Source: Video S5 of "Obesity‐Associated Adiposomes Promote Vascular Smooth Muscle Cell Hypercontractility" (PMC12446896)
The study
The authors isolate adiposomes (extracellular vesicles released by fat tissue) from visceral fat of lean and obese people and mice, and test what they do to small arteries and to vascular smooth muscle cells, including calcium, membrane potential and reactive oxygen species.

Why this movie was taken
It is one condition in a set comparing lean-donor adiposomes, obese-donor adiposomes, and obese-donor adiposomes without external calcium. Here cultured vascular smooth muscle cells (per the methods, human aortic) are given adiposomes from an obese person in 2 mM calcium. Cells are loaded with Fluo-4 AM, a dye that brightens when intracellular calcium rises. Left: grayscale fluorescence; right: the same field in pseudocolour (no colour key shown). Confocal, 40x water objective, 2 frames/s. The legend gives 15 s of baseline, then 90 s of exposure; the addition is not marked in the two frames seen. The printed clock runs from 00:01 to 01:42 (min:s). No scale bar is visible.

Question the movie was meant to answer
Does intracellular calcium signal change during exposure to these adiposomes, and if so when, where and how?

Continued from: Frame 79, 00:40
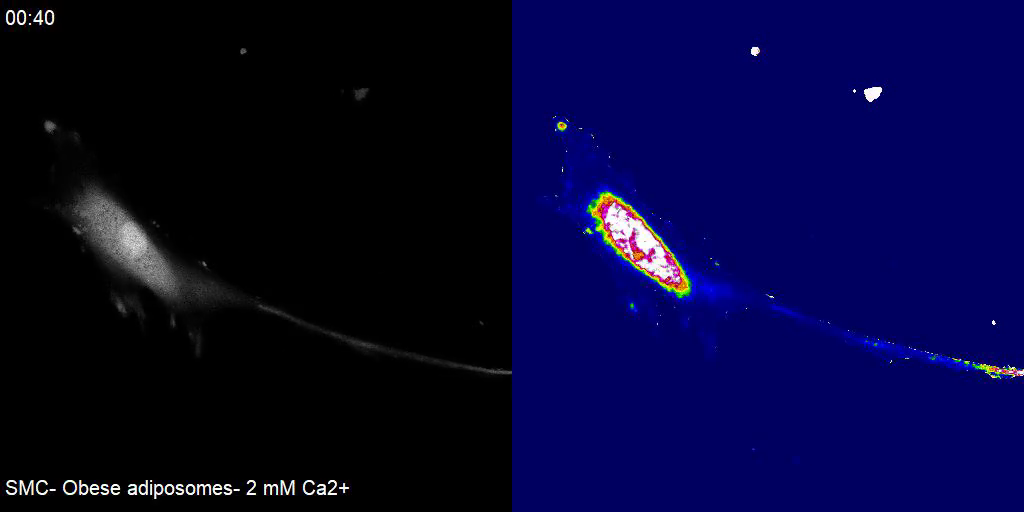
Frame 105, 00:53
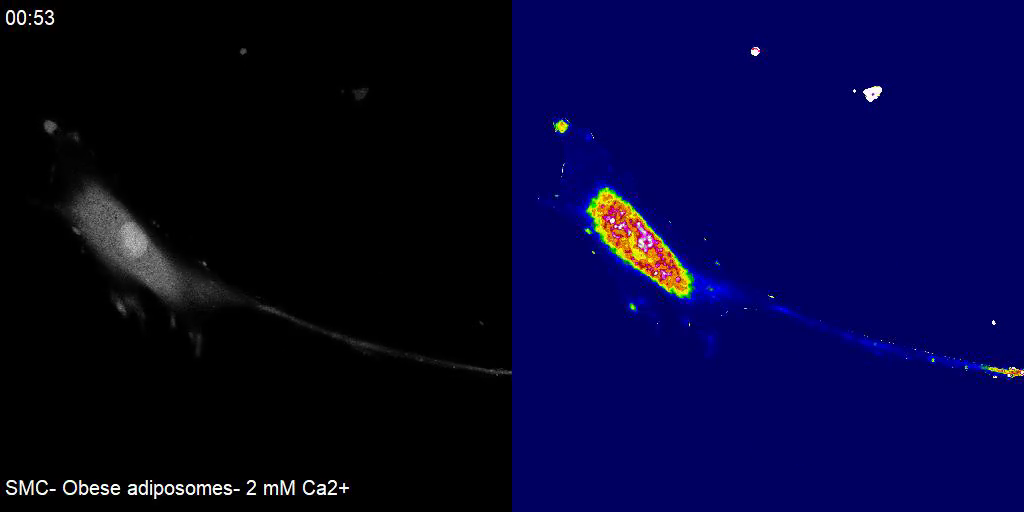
The smooth muscle cell continues to clear its apparent calcium rise, but slowly and incompletely. Fluo-4 falls throughout the body, faster until about 00:45 and then much more gently, and at 00:53 it still stands at about twice its starting level. The decline therefore lasts much longer than the rise of a few seconds. Pumps, exchange and SERCA probably now exceed supply only slightly, perhaps because some entry or release persists.

The long process meanwhile begins to change shape. From about 00:48 to 00:50 its smooth, continuous shaft develops a few small bright spots at fixed places along its outer half. They are probably the first swellings or membrane blebs, although dye-holding organelles could look the same at this size. High calcium could loosen the cortex under the membrane, and osmotic or light stress could too.

The highest remaining patch lies over the nucleus, with the lowest strip along its edge. Nucleoplasm may drain late, since its calcium must leave through pores, but a small shift of the nucleus against the starting image would also pair high and low patches. The far process loses signal with the body. The cell body has not visibly shortened.

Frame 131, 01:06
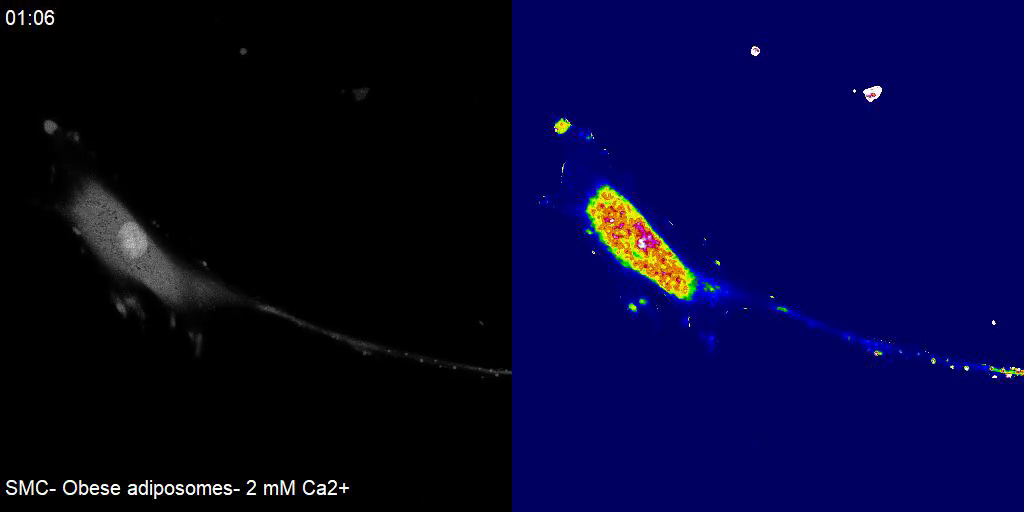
The smooth muscle cell is settling into a slowly falling, still elevated state, about 50 s after the stated addition. Fluo-4 in the body loses only about 2 to 7% over 13 s and stays near twice its start. If this is calcium, removal now nearly balances supply. In smooth muscle generally, such a tail often depends on continued entry, which the calcium-free condition would test. The fine cytoplasmic pattern again resembles that seen before the rise, so the optical section is probably close to where it was then; a signal still doubled in that section makes real calcium elevation more likely than focus drift alone.

The long process is now breaking up into beads. Round bright spots appear at fixed places, several bulging from one side, and brighten while the shaft between them dims. The smooth process seen before the rise had none, so refocusing alone does not explain them; they are probably blebs or swellings of the membrane. In other cells, raised calcium enlarges blebs [PMC7817837], but light or osmotic stress could act here as well. Short protrusions gain similar points.

The patch over the nucleus remains highest, consistent with slow nuclear clearance or a slight nuclear shift. The cell body has not visibly shortened.

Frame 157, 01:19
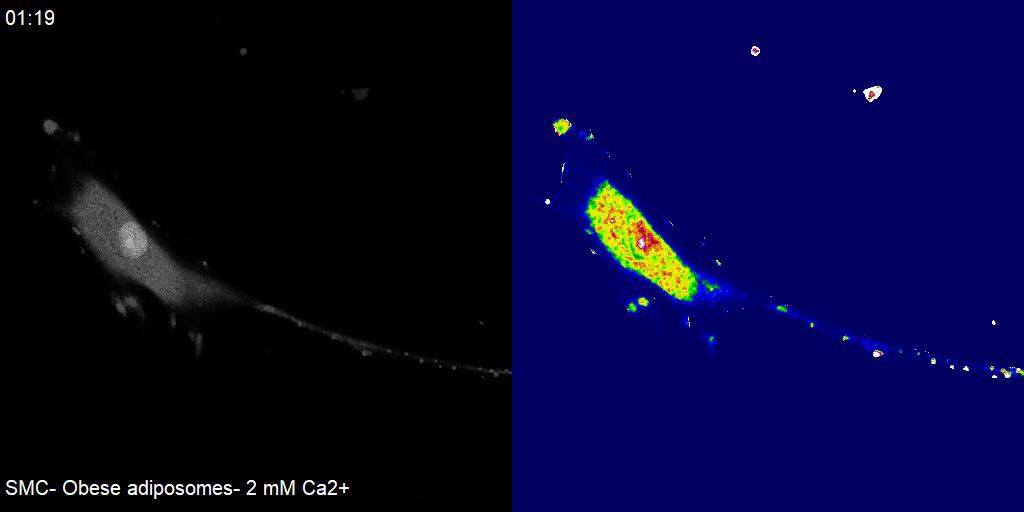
The smooth muscle cell is still clearing its apparent calcium rise, about 64 s after the stated addition. Fluo-4 drops by roughly a tenth in the cytoplasm around the nucleus over 13 s, gradually and without a renewed rise. My earlier near-balance of supply and removal was therefore premature: if this is calcium, pumps, exchange and SERCA probably still outpace entry or release, though the body remains well above its start and bleaching may add a little.

The nucleus loses only about half as much as the cytoplasm next to it and stays the highest area. Calcium leaving through pores could lag a falling cytosol; in heart muscle cells, too, nuclear calcium decays more slowly than cytoplasmic calcium [PMC6373492]. One bright spot inside the nucleus, possibly a nucleolus now in the section, contributes to this patch.

The beads along the process become rounder and wider while the shaft between them fades further, and some of those at the side are separate from it in this section. With the total signal of the process nearly constant, dye-filled cytoplasm is probably being gathered into swellings. The short protrusions round up in the same way. The cell body has not visibly shortened.

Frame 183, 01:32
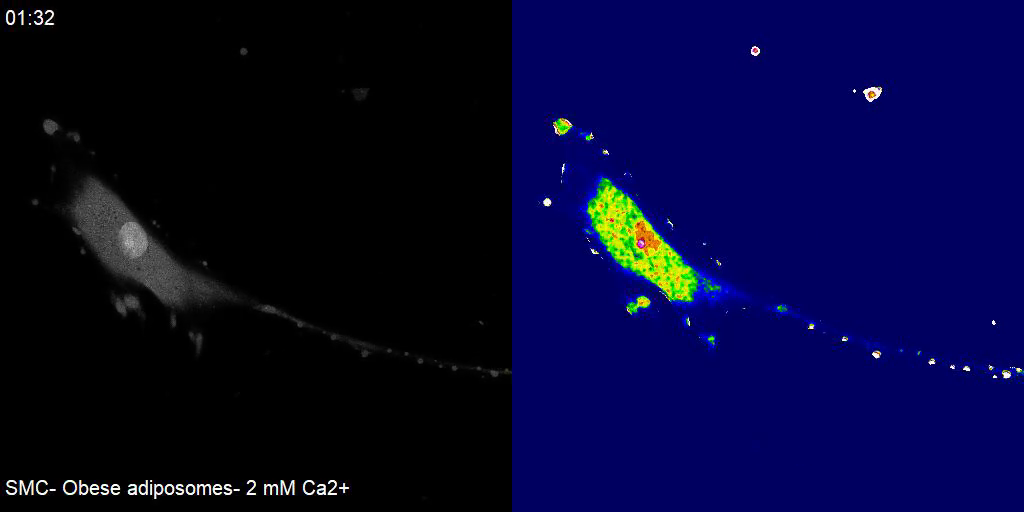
The smooth muscle cell keeps clearing its apparent calcium rise, about 77 s after the stated addition. Fluo-4 falls smoothly through the whole body by another 5 to 7%, with no second rise, so pumps, exchange and SERCA probably still exceed supply. The body remains above its start, which fits one prolonged transient better than oscillation.

The nucleus now falls in parallel with the cytoplasm, as expected if nucleoplasm follows cytosol through the pores. One small spot within it stays at the top of the scale, more likely a fixed nuclear structure, such as a nucleolus, than trapped calcium.

Along the process, the beads keep widening into round bulbs, some with a paler centre, while the stretches between them fade. Calcium should diffuse readily between neighbouring beads, so the process is more likely being remodelled into swellings or blebs than carrying separate calcium signals. Small bulbs also stand out around the cell body's margin and at the ends of the thin upper part, so the change involves much of the cell surface. The larger off-cell particle dims slightly, so bleaching or focus may exaggerate the body's decline. The cell body has not visibly shortened.

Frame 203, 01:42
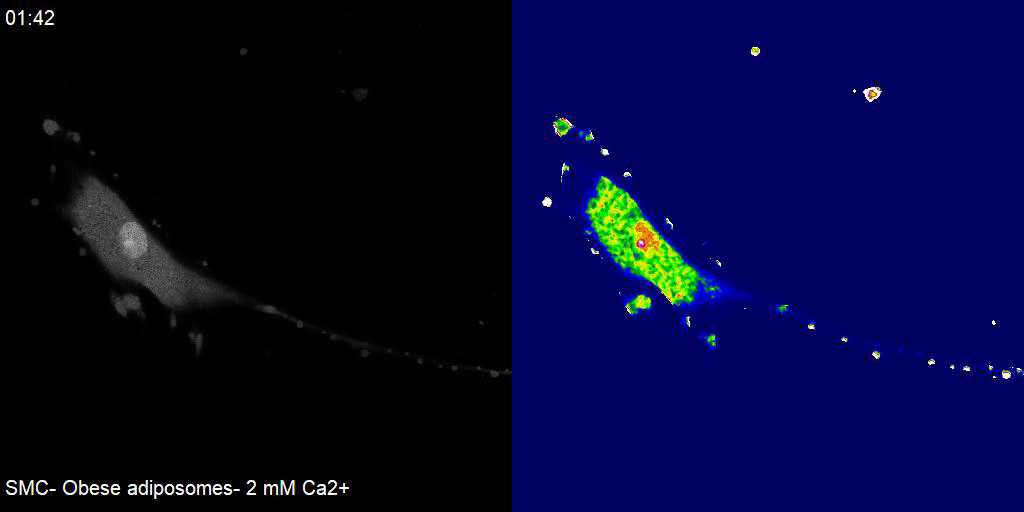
The smooth muscle cell ends this interval with its apparent calcium rise still only partly cleared, about 87 s after the stated addition. Fluo-4 slips through the body by about 3 to 6% in ten seconds, without a second rise, so removal is probably now only slightly ahead of supply. The cytoplasm around the nucleus stands near 1.5 times its start and the nucleus near 1.9 times. The nucleus's bright spot stays fixed, which further favours a nuclear structure over trapped calcium. The small off-cell particle also drops, mostly by 01:35, so bleaching or focus change may account for some of this slight decline.

The long process is now mostly a row of separate round bulbs on a faint shaft, and smaller bulbs line the body's margin. The process also loses overall signal, bulbs included.

Overall, this cell shows one delayed, body-wide rise over seconds and a slow, incomplete fall, with no travelling wave, repeated oscillation or visible shortening of the body, followed by beading of its process. Focus or cell height probably changed during the rise, but a signal near threefold at its peak, and still doubled when the cytoplasmic pattern had come back, fits a prolonged calcium transient. Entry and store release cannot be separated here; the calcium-free and lean-donor conditions are needed.

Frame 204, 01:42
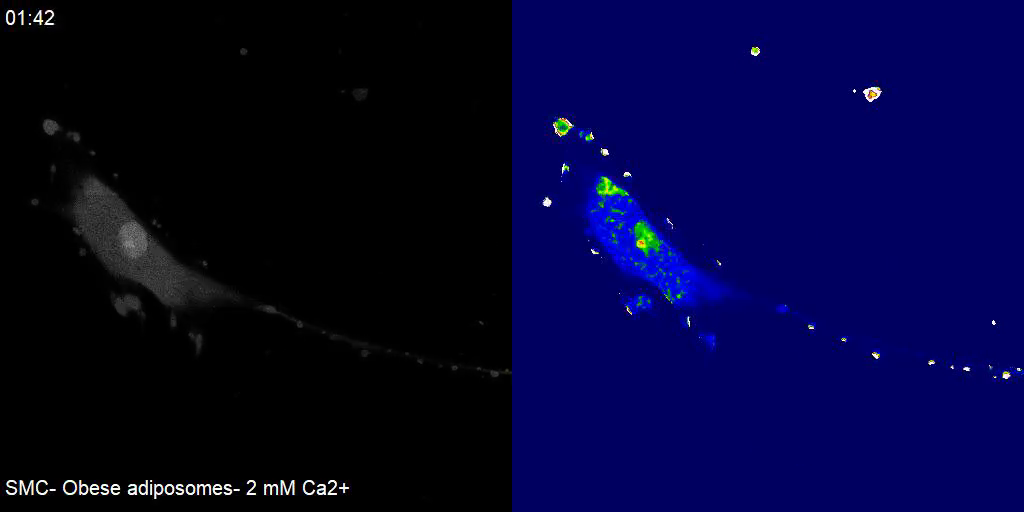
The smooth muscle cell did not clear its calcium in this last step, although Fluo-4 falls abruptly by a quarter through most of the body without the printed clock advancing. Everything above a sharp horizontal level across the upper end of the cell body keeps exactly its previous brightness, including the upper tip and the off-cell particles. Below that level nucleus and cytoplasm drop together by the same quarter. A boundary that follows the scan lines and ignores cell structure is what an incomplete final scan, or an averaged frame missing its last pass, would give. Pumps, exchange and SERCA could not remove calcium along such a line, equally in nucleus and cytoplasm, in half a second.

This also explains why the upper end of the body seems to stand out: it simply kept its earlier value. The nucleus and its fixed spot remain relatively high, as before. I would therefore keep the slow, incomplete recovery, with the cytoplasm still near 1.5 times its start, as the best reading, and not treat this drop as a return to rest.

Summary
A vascular smooth muscle cell keeps cytosolic calcium low by pumping it out and loading it into the reticulum; entry or store release raises it, activating contraction through calmodulin. Fluo-4 reports this balance, though not a concentration. The cell body stayed quiet through the stated baseline and until about 00:26, while the neck and near process slowly lost a third of their signal. From about 00:27, some 12 s after the stated addition, signal climbed through the cell body without a travelling front. It peaked at 00:34 to 00:35, near three times its start in the nucleus and two to three times in cytoplasm, fell quickly until about 00:45, then slowly, ending near 1.9 and 1.5 times. From about 00:48 the long process broke up into round beads, and bulbs later appeared around the margin. No second rise or shortening of the cell body appeared. The abrupt closing drop at 01:42 starts at one scan line and is an incomplete last frame, not clearance.

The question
Yes for the signal, only partly for the cause. Fluo-4 is nearly flat until about 00:26, doubled by 00:31, maximal at 00:34 to 00:35 and still about doubled at 01:06. It rises in cytoplasm and nucleus together; the far process starts with the body, while the neck and near process follow more weakly. The fine cytoplasmic pattern changes during the rise, so focus or cell height shifted too. By 01:06 that pattern had returned with the signal still doubled, so a calcium transient is likely. Off-cell particles brighten in step; they may be dye-holding fragments, but this is unexplained. In the companion recordings, one cell given lean-donor adiposomes and one given obese-donor adiposomes without external calcium show no such rise, as expected if obese-donor vesicles trigger a response needing calcium entry. With one cell each, an unmarked addition and no vehicle control seen, this movie cannot prove that or exclude store release.

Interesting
The process and protrusions bead after the calcium peak (clear at 01:06, rounder at 01:42). Raised calcium enlarges blebs in other cells [PMC7817837], but the lean-donor cell also grows bulbs at its margin without a calcium rise, so light damage or handling may be enough. I am confident of the shape change, unsure of its cause. Test with membrane and actin markers in z-stacks, calcium chelation, and vehicle and illumination controls.

The neck rises far less than the body (00:31). Calcium handling might differ between regions, but thickness or focus may explain it; confidence is low. A calcium-insensitive reference dye or ratiometric indicator, imaged in volume, would decide.

The nucleus clears more slowly than the cytoplasm beside it (01:06 to 01:42). Heart muscle nuclei do this too [PMC6373492], and it could prolong calcium-dependent transcription signals, but a fixed bright nuclear structure and different Fluo-4 behaviour in nucleoplasm confuse the reading. Confidence is low. Nuclear- and cytosol-targeted calcium sensors would test it.

